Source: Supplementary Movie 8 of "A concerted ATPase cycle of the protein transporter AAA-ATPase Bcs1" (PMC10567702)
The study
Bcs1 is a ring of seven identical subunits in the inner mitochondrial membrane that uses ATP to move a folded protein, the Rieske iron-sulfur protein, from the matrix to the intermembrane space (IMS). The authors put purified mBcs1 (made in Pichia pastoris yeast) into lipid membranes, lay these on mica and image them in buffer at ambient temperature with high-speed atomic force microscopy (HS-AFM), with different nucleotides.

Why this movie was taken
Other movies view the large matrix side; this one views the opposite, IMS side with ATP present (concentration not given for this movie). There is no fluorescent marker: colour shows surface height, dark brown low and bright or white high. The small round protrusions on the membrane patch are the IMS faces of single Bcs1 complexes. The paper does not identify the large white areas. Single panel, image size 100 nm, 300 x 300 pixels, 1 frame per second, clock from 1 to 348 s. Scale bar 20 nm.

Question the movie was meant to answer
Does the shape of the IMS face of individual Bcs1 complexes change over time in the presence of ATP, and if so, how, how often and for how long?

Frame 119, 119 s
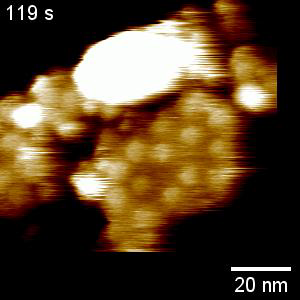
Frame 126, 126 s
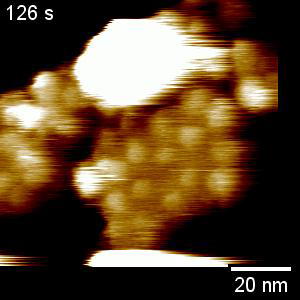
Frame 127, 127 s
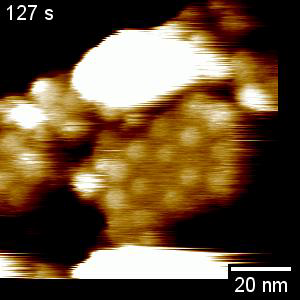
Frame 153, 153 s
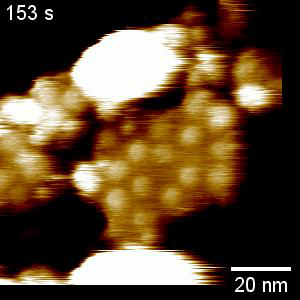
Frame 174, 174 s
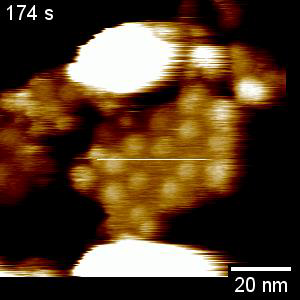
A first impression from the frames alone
The complex described as permanently low appears to rise to nearly its neighbours' height in mid-movie, together with its surrounding membrane. Seen: from 1 to 119 s this IMS face is a faint dome in a visibly lower moat of membrane. From about 153 s, and clearly at 176, 219, 273, 306 and 325 s, it is a distinct cap closer to its neighbours, and the moat is much weaker. My notes said it stays low, so they probably missed a slow change. Inference: cap and membrane rising together point to a local membrane or seating depression relaxing, more than to an IMS-face conformation alone. A slow conformational change that reshapes the adjacent lipid is also possible. The change spans a scan-area shift near 126 s and a dull spell at 120-150 s, so levelling must be excluded.

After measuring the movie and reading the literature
A low protein and its membrane slowly rise
In one patch packed with the protein transporter Bcs1, a low complex and the membrane beside it slowly came closer to their surroundings over about five minutes, most likely because a dent in the patch relaxed, though other complexes drifted in height as well and uneven image levelling is not ruled out.

Two limits first. The level of the low complex, L, is not the only one to drift: over five windows it ranges 18 units, but A and K range 22 and D 15, and in the nucleotide-free movie K ranges 26. About half of its approach to the neighbours comes from A and G falling. Whether a levelling error contributes cannot be tested without raw heights.

What holds is a joint rise of L and the membrane beside it. The patch shows the IMS faces as small domes on lipid. Until 118 s, L lies about 25 units (0.8 nm if a dome is 1.2 nm) below the plane of its eight neighbours, and the moat about as far below other membrane. By 268-325 s these are 6 and 3 units. All three moat points rise, by 19, 19 and 26 raw units, and in at least 98% of reference subsets; L rises in 56 of 56 dome subsets and 96% of membrane subsets. Its late change is the largest of nine domes. The cap does not grow above its moat. The rise is ramp-like with a jump near 120-126 s, where the scan area moved, and partly reverses at 326 s, again in both.

Dull imaging does not account for it: at matched dome contrast the change remains. A same-row gap test agrees at first but drifts back later, and membrane points elsewhere move up or down by 15-24 units, so reshaping may extend across the patch.

Movie 1, without nucleotide, seems to show the same patch, with L and moat nearly level for 215 s. The array looks narrower in the ATP movie, but an outside cluster is narrowed too, so I do not claim compaction. The order of recording is not stated.

The best reading, at 55%, is a dent in the seating of this patch that relaxes; the cause is inferred. Patch-wide levelling or bending in the image gets 25%. A long-lived shorter Bcs1 state matches the depth, 0.7 nm on the matrix side, but not the slow course, and 0 of 8 other domes share it.

The source text, Figs 1 and 5, Supplementary Fig. 1 and review passages describe only sub-second switching. The nearest known result is non-planar FocA/GlpF clusters. This is one complex in one movie, useful mainly as a warning that baselines in such patches drift.

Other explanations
1. Levelling, scan shift or patch-wide bending in the image: about 25%.
For: jump of about 10 units near 120-126 s, at the scan-area shift; A, G, m10, m12 fall while the middle rises, the pattern of a curvature change; the same-row gap difference m1-m13 goes -25 to -6 but back to -12 and -21.
Against: the rise continues long after 126 s; row offsets cannot explain L rising while G, in nearby rows, falls; reference subsets agree in sign. Cannot be settled without unlevelled data.

2. Long-lived Bcs1 state that lowers the complex and its lipid: about 8%.
For: matrix-side ATP form is about 0.7 nm shorter, near the 0.8 nm dent; L is nearly level in Movie 1.
Against: dwell 5.6 s in the paper, a gradual rise here; 0 of 8 other domes shares it.

3. Tip blunting: about 7%.
For: the dull spells 120-152 and 237-265 s lower dome height and L-moat.
Against: at matched dome height 36-40 units, L still goes -29 to -8 and moat -27 to -3.

4. Material moving under the patch: about 5%, not testable.

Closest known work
Nearest: PMC12412613 (opened, passages only; FocA/GlpF HS-AFM): packed clusters are non-planar and proteins tilt, depending on lipid. Same: vertical misfit of reconstituted proteins. Left as new: one interior complex and its membrane changing level over minutes.
PMC10567702 (source, opened): same movie, sub-second switching only.
PMC11143374 (opened, passages only; Bcs1L cryo-EM): shallower membrane basket in ATP state-2; no slow dent.
PMC12219900 (opened, passages only; yeast Bcs1): airlock states; no AFM of a dent.

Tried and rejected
Phase correlation replaced by a correlation search. Gaussian dome widths reached bounds and parabola widths were noisy: not used. F dropped after 208 s, reached by the lower white body. My earlier statement that other domes move 3.4 units or less holds only for the pooled 153-325 s window; with finer windows they move up to 22, so it no longer supports uniqueness. Between-movie compaction rejected as unproven. Single step rejected for a ramp.

